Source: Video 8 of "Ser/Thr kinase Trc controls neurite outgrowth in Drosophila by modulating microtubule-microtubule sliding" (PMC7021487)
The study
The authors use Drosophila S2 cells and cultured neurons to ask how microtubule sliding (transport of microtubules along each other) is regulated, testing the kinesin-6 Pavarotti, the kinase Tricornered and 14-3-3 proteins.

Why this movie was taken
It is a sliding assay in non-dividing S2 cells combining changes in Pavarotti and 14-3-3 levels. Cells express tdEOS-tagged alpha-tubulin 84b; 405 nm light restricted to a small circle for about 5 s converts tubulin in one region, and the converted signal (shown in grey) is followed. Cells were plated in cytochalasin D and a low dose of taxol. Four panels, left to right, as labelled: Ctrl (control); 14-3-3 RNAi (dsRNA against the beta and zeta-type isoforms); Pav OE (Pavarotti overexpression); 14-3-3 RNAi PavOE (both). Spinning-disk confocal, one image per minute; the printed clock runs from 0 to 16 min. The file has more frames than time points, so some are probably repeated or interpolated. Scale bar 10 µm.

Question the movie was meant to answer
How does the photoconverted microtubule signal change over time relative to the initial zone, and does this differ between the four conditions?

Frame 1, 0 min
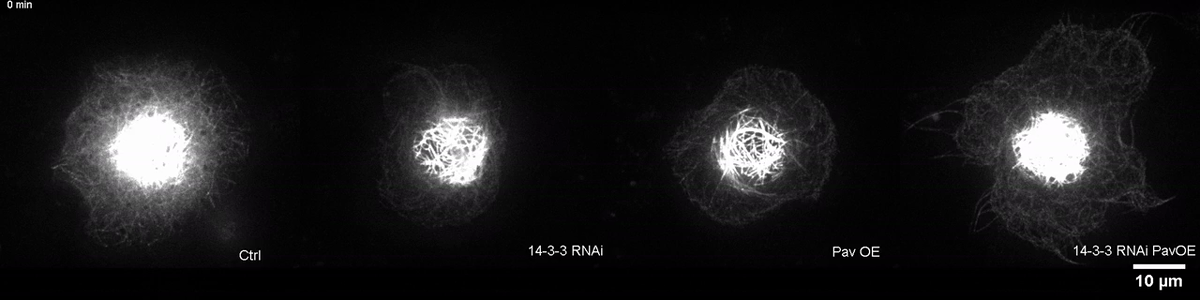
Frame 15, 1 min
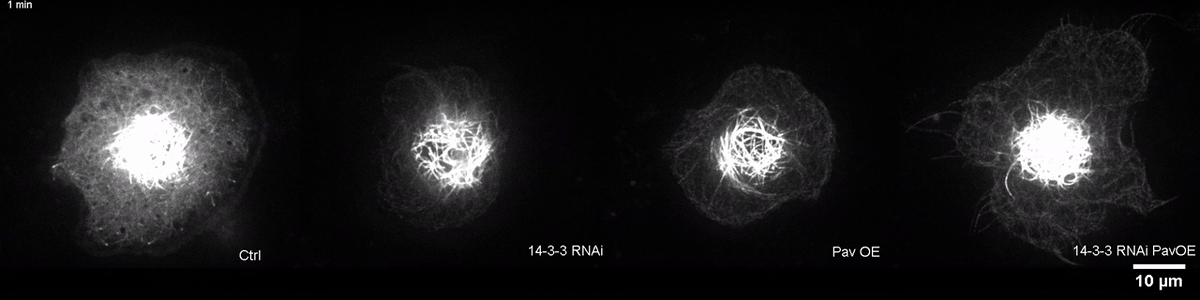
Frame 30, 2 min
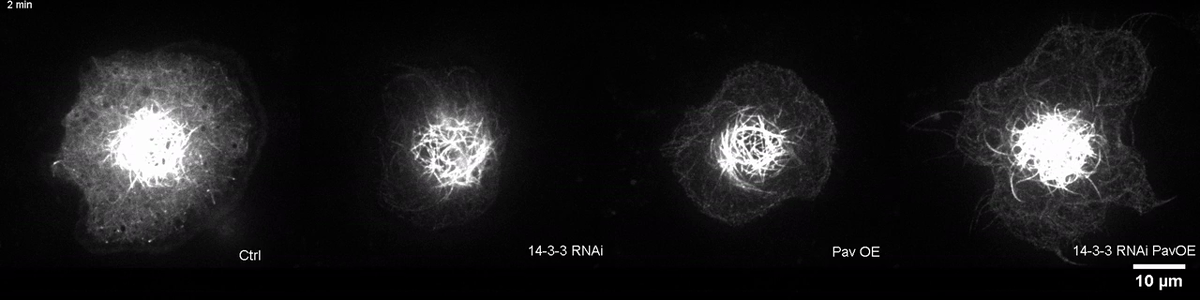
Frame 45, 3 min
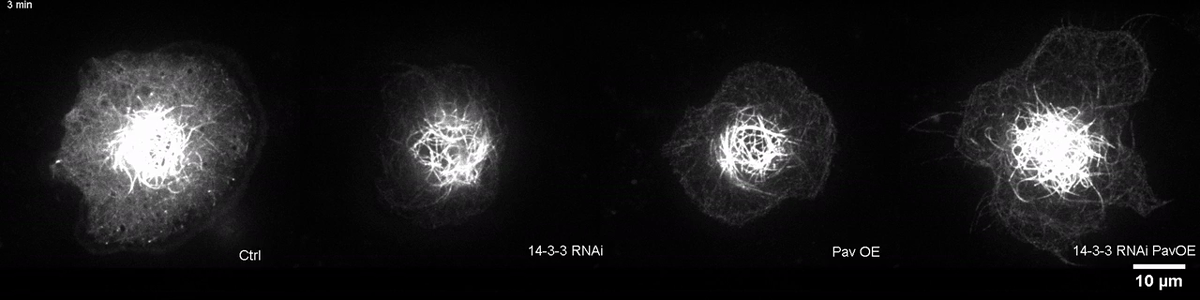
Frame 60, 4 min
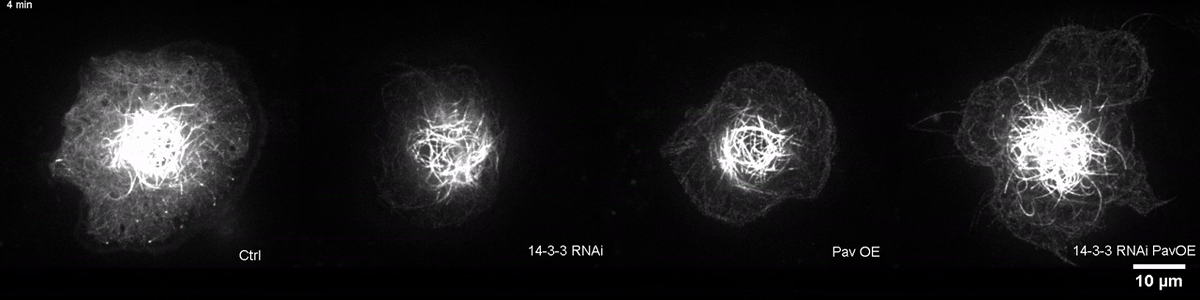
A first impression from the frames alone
Combining two treatments that each accompany low export gives the most mobile array, above control. In the frames, the 14-3-3 RNAi and Pav OE cells export least, while the cell with both treatments rearranges and exports most, exceeding even the control. If 14-3-3 loss only released a Pavarotti brake, 14-3-3 RNAi alone should be at least as mobile as control, and the double should approach it rather than overshoot. Guesses: Pavarotti without 14-3-3 may be diverted (for example to the nucleus or into inactive complexes) and titrate a partner of the endogenous protein; 14-3-3 loss may have a second, opposite effect on sliding that excess Pavarotti masks; or this is cell-to-cell variation, with one cell per condition.

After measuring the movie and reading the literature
Double treatment restores sliding; no population overshoot
The one doubly treated cell in this movie does spread its marked microtubules furthest, but the paper's 21-26 cells per condition show that control, 14-3-3 loss and the double treatment slide about equally and only Pavarotti overexpression slows sliding, so the odd ordering is best read as variation between single cells.

The assay marks a disc of tubulin and asks how fast marked microtubules leave it. Pavarotti, a kinesin-6, is thought to crosslink microtubules and brake sliding by kinesin-1. The first reader saw both single treatments export poorly and the double overshoot control, and inferred a paradoxical interaction.

What counts against that comes first. The test it needs, many cells per condition, cannot be made here: the movie has one cell per condition and 17 real images. The paper made it. In 21-26 cells per condition, 14-3-3 RNAi slides at 1.05 of control and the double at 1.20, neither different from control (p = 0.99 and 0.78); only Pavarotti overexpression is low, at 0.35. There is no low 14-3-3 RNAi and no established overshoot, although a small one lies within the confidence interval (0.8-1.6).

What is seen in the movie is half of the claim. The one double cell is the fastest of the four: 0.0206 per min against 0.0177 in control, 0.0103 in 14-3-3 RNAi and 0.0089 in Pavarotti overexpression, and it reaches the edge more widely than control in 46 of 48 settings. Its final redistribution equals control's (0.38 each).

Whether the 14-3-3 cell is truly slow depends on the measure. Rank-threshold rates put it near the Pavarotti cell, as the reader said. Its central array nonetheless reshuffles more (3-min persistence 0.47 against 0.67). Reach to its edge is at or above control in 18 of 24 settings if the threshold follows the dimming zone, but in only 2 of 24 if it does not. The cell is half control's size and its panel dims most. Fig. 4B shows what looks like the same cell, brightened, with many exported filaments.

Single cells are poor witnesses. Controls in five movies range from 1.10 to 4.78 %/min, or to 1.54 without one badly segmented cell. The double's 2.00 exceeds 4 of 5 controls but is below 3 of 3 Pavarotti RNAi cells.

The simplest reading is rescue: without 14-3-3, less Pavarotti sits on microtubules (15.4 to 5.5%) and excess Pavarotti cannot brake. Variation between cells as the cause of this movie's ordering is inferred.

One question survives, from the printed means only. Pavarotti or Trc RNAi raises sliding 1.5-3.4 fold, yet 14-3-3 RNAi does not, and the passages I read do not discuss it. Partial or isoform-limited knockdown suffices; the text and primer list even name different isoforms. A second, opposing 14-3-3 target such as Ncd is possible and untested.

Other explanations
(1) Titration: Pavarotti freed from 14-3-3 sequesters a partner and sliding overshoots. For: Pavarotti-positive microtubule area falls from 15.4 to 5.5% with 14-3-3 RNAi; nominal 1.20. Against: p = 0.78 versus control; S745A, which does not bind 14-3-3, does not exceed Pav RNAi (3.49 vs 3.16, p = 0.94), though endogenous Pavarotti was depleted there, so titration of the endogenous pool is not directly tested. About 4%.
(2) 14-3-3 loss also lowers sliding by a second route, cancelling release of the endogenous brake. For: Pav RNAi (1.6-3.4 fold) and Trc RNAi (1.5-2.1 fold) raise sliding, 14-3-3 RNAi does not (1.05); 14-3-3 holds kinesin-14/Ncd off microtubules. Against: incomplete or isoform-limited knockdown gives the same flat result. About 8%; untested.
(3) Low Pavarotti expression in the pictured double cell. Untestable here: only converted tubulin is shown. Could explain control-like speed in this one cell.
(4) The double's lead is a display artefact. Rejected for this cell: survives matched footprint, matched clipping and 46 of 48 edge settings.
(5) The 14-3-3 cell's low export is wholly a display artefact. Not established: the answer flips with the brightness reference.

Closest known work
PMC7021487 (source; opened): the same experiment counted; double, control and 14-3-3 RNAi do not differ, Pav OE is low. Nearest paper; nothing in the movie is left as new. PMC9203013 (opened, passages): 14-3-3 inhibition in Drosophila ovary extract increases microtubule binding of Pav and Tum, opposite in direction to the source's Fig. 4E; no sliding assay. PMC5626551 (opened, passages): 14-3-3 inhibits kinesin-14/Ncd microtubule binding; a candidate second target, no sliding assay. PMC4838857 (opened, passages): Pav bundles but does not move microtubules unaided; a crosslinking brake on kinesin-1 is proposed; the passages returned contain no 14-3-3 test. PMC4302008 (del Castillo 2015) could not be opened. Douglas 2010 and Fesquet 2015 are known only through the source paper's citations.

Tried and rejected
Fixed grey-level thresholds and raw intensity fractions: unsafe, since control starts 95% clipped and panels dim unequally; that call's micron values are wrong (bar misread as 20 px, corrected to 52 px). A single reach-to-edge setting (Ctrl 0.71, 14-3-3 0.71, Pav OE 0.29, double 0.92) first looked like proof that 14-3-3 RNAi equals control; 48 settings showed that this depends on the brightness reference, so I withdrew it. Mean radius of local-contrast signal and whole-cell filament occupancy do not rank Pav OE low, so they cannot serve as tests of braking. Video 3 cells are partly under-segmented.

